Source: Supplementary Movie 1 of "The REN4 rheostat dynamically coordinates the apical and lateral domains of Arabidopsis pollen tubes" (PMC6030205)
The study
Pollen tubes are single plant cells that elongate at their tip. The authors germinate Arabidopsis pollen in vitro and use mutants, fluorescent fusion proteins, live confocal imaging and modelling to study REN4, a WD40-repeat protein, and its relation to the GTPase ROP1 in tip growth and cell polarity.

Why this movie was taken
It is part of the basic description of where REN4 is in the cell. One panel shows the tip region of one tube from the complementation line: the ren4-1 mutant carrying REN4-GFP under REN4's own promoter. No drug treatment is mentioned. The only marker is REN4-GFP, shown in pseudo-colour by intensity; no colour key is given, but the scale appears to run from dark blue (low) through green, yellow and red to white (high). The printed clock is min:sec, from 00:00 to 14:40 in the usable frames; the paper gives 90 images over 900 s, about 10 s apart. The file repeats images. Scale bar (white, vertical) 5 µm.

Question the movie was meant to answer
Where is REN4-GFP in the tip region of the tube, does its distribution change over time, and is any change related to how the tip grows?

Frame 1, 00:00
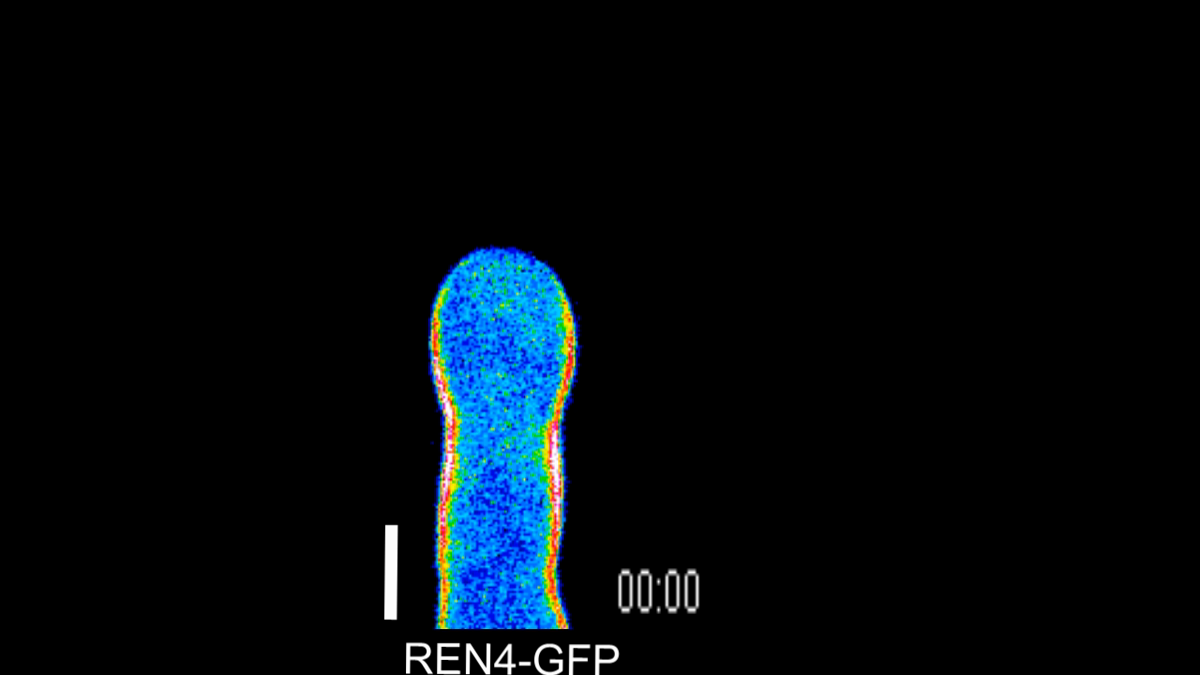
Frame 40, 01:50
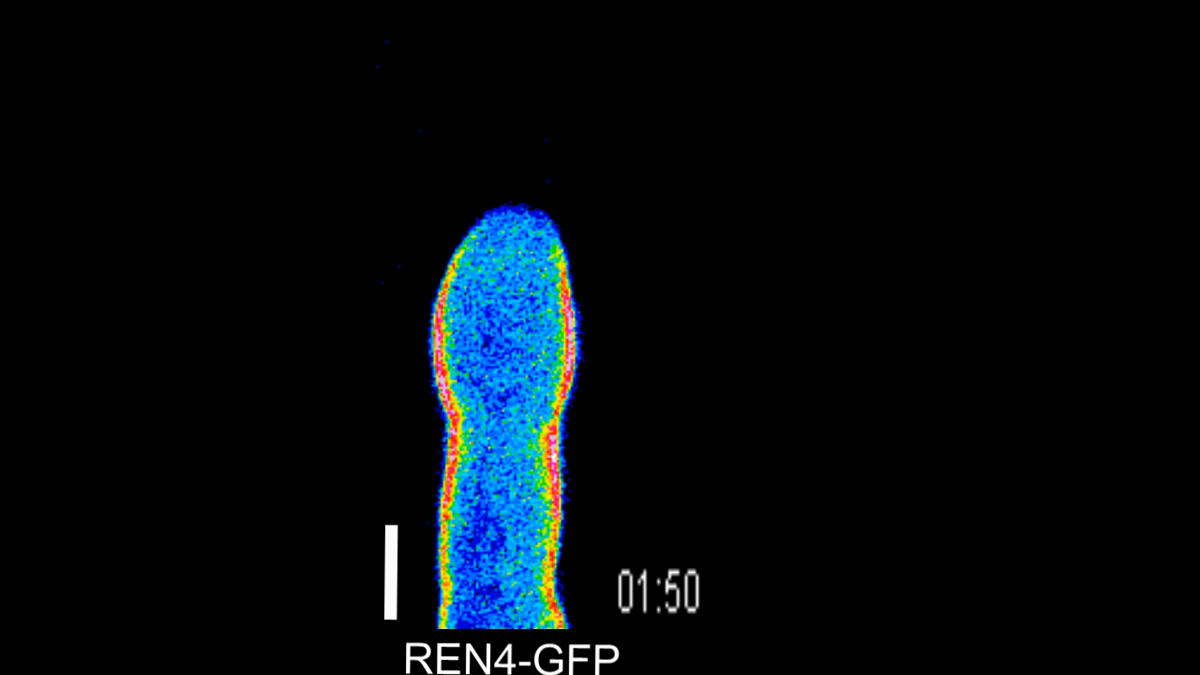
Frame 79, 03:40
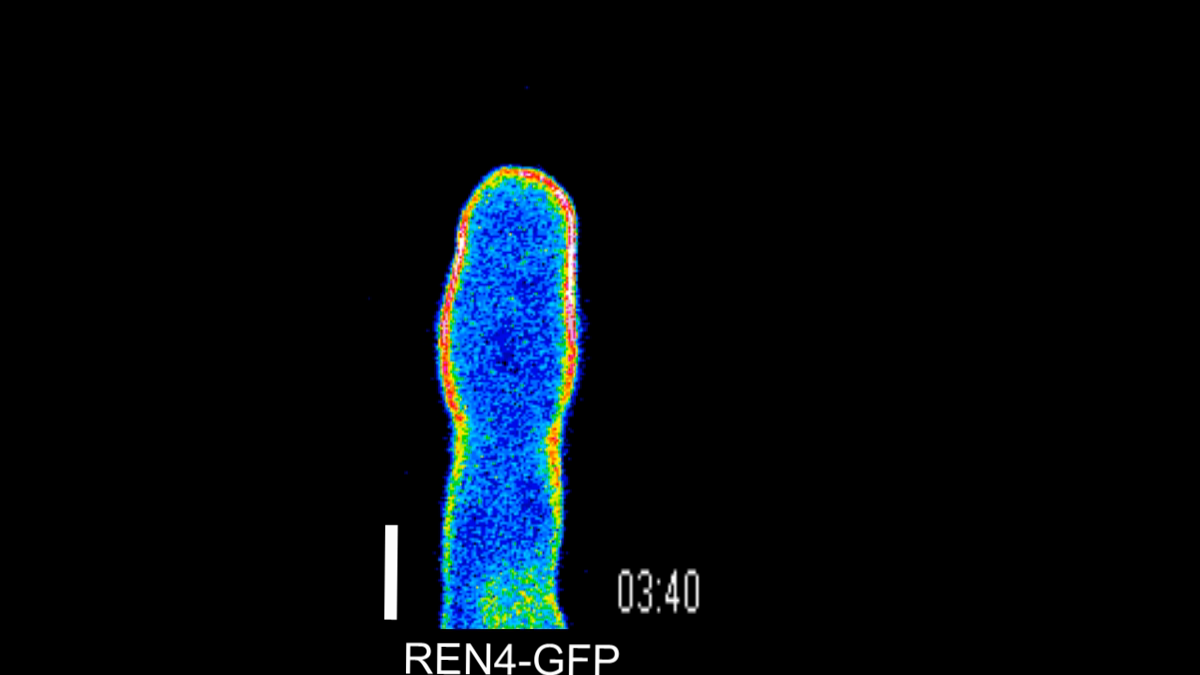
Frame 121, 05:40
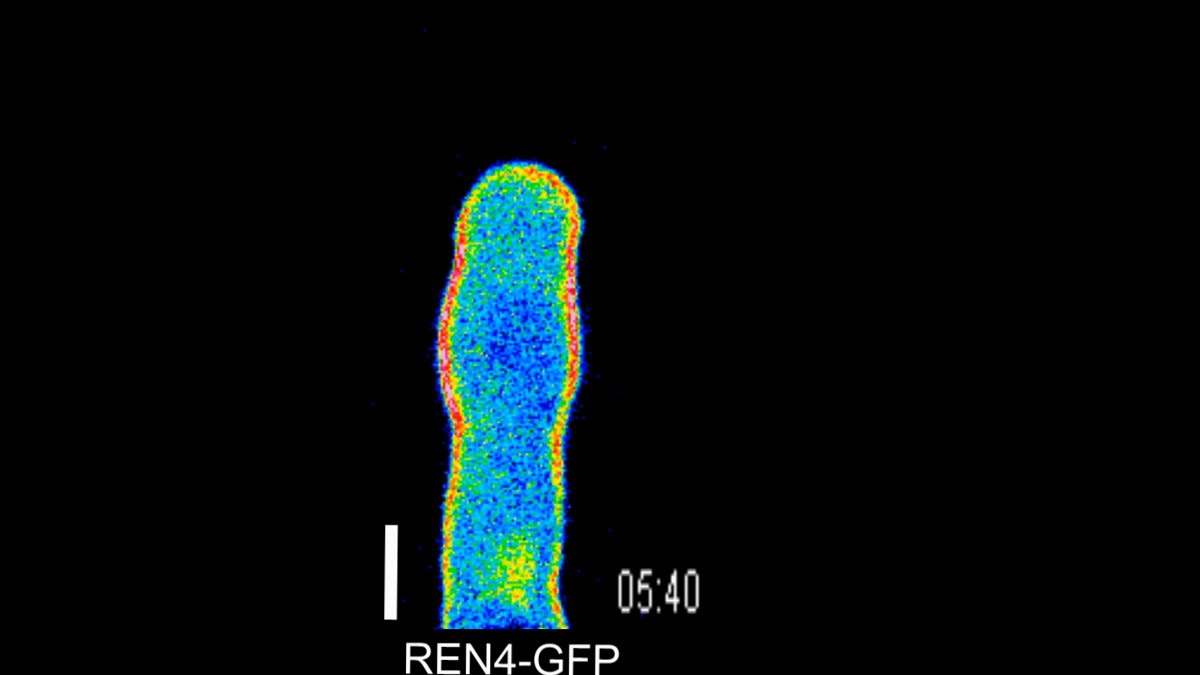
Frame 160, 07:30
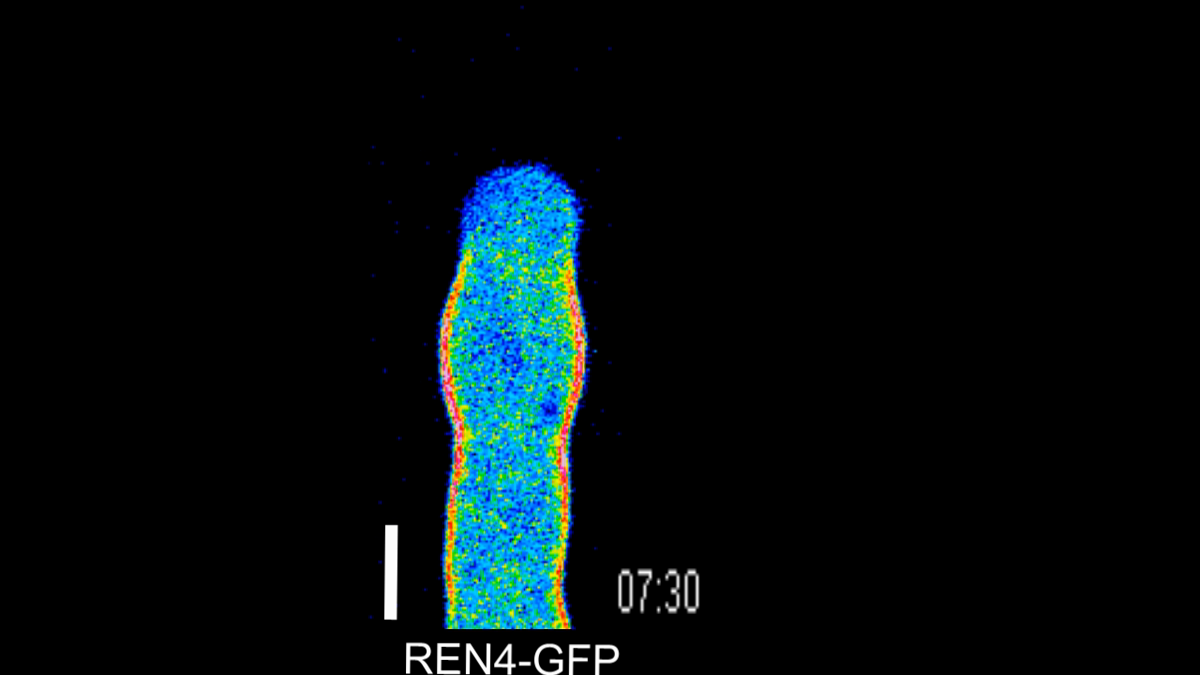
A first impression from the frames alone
REN4 begins to cover the dome as the first growth pulse peaks, before the tip stops. Seen: REN4-GFP still ends at the shoulders at 02:10, lines most of the dome by 02:50 and all of it by 03:10. The tip stops only afterward. The rim stays continuous with the flank signal as it extends, like a moving front. Inference: REN4 may be recruited by something that accumulates during fast growth (active ROP1, calcium, anionic lipid) and then help end the pulse as delayed negative feedback. Alternatively, exocytosis may fall before the wall slows, and REN4 then fills in by lateral spread. The order does not separate these. ROP1 is not labelled.

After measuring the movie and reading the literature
REN4 enters the tip's shoulders before growth stops
In four growth slow-downs seen in three pollen tubes, the protein REN4 first brightened at the shoulders of the tip about 12-40 seconds before the tip stopped or nearly stopped, but it reached the very apex before the stop in only two of the four, and in one tube growth had clearly slowed first.

Against the finding first. The tests that would show REN4 ends a growth pulse (acute REN4 removal, an exocytosis marker, bleaching of the advancing rim, many tubes) cannot be run on these files. In Movie 2 growth had slowed from about 8 to 6 um/min before REN4 first rose, and in Movies 2 and 3 a sustained signal at the very apex came only after the stop or near-stop.

What is seen: REN4 sits on the side membrane and is kept off the growing dome. In the first pulse it rises at the right shoulder at 150 s, in the image that ends the fastest step, reaches the apex by 160-180 s and the left shoulder last; the tip stops at about 190 s with the left shoulder still weak. The reader's order is right for onset, but full cover does not precede the stop. In the second pulse REN4 enters from both sides at 630-640 s and the tip stops at 670 s. Movie 3 brightens at 147-150 s and stops at 159-162 s; Movie 2 brightens at 58-68 s and nearly stops at 86 s. So the shoulders brighten before the stop in 4 of 4 transitions from three tubes. Against the slowdown the score is 1 before, 1 after and 2 unresolved, because images are 10 s apart and a bright rim shifts the measured edge by 6-7 pixels.

The route is untested. Lateral spread is supported by the continuous first front, the authors' FRAP and dimming of the membrane further back. Recruitment from the cytosol is supported by the fast second filling and a clear cytosolic fall in 2 of 4 transitions, but the fall is small in pulse 1 and not specific in Movie 2. Both may contribute. Clathrin returns about 20 s after REN4 in Movie 3, and active ROP1 rises with REN4 in Movie 2, one tube each.

The source paper already plots this tube (Fig. 1d-f), ties apical REN4 to cessation, describes spread from collar to apex, proposes lateral diffusion and models REN4 as a rheostat on ROP1. What remains is a timing detail for three tubes: REN4 reaches the shoulders before the stop, but not reliably before the slowdown. The reader's delayed-feedback idea stays possible and is not shown. I rate it low.

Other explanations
(1) REN4 as delayed negative feedback that helps end the pulse, about 0.25. For: precedes the stop in 4 of 4; overexpression inhibits growth and REN4 binds GTP-ROP1. Against: Movie 2 slows first; apex is reached after the stop in 2 of 4. May coexist with the best explanation.
(2) Lateral spread as the main route, about 0.4. For: continuous front in pulse 1; the authors' FRAP recovers first at bleach edges; basal-shank membrane dims while the dome fills (about 10 to 6-7 in pulse 1, about 8.5 to 5 in pulse 2), as redistribution would give. Against: pulse 2 fills about 5 um in 10-20 s, versus about 30-60 s for the model's D of 0.2 um2/s (my arithmetic, two-sided entry shortens it); the near flank does not dip.
(3) Cytosolic recruitment as the main route, about 0.35. For: cytosol falls clearly in 2 of 4 (pulse 2, 4.4 to 2.0; Movie 3, 164 to about 124, starting after the shoulder onset). Against: only a small fall in pulse 1, already under way before onset; in Movie 2 the cytosol declines from the start, so its fall is not specific. Focus change, bleaching and organelles entering are not excluded.
(4) Artefact of focus, display or repeated frames: about 0.03 for REN4 arrival; about 0.3 that the coincidence with peak speed is sampling plus edge bias.

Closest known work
PMC6030205 (source, opened): nearest. Same tube, same plot, same collar-to-apex spread and negative-regulation idea. Left as new: the shoulder-first rise 12-40 s before the stop, and its inconsistent order relative to the slowdown. PMC5698331 (opened at keywords): exocytosis-coupled feedback on ROP1 through REN1; a different protein, no REN4. Seen only as search results, not opened: PMC5853864 (growth oscillations, ions), PMC7582345 (ROP1 interactome), PMC8364238 (SPIRRIG in root hairs). Six searches listed no other paper on REN4 entry timing.

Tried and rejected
First crop cut off the tip; redone. Three edge definitions agree on order but all retract 6-7 px when REN4 leaves. Correlation of REN4 with speed during the 8-12 s pulsations of Movies 2 and 3 was discarded because rim brightness moves the edge. Shoulder levels slightly above flank at 290-300 s were not used: near saturation. Dropped from the first version: 'travelling recruitment front' (pulse 2 is two-sided) and the claim that ren4-1 tubes oscillate in growth (the text describes longer periods of apical ROP1 activity). Needed tests that could not be run: raw intensities, many tubes at 1-2 s with an intensity-independent edge marker, FRAP on the advancing rim, exocytosis and calcium markers.

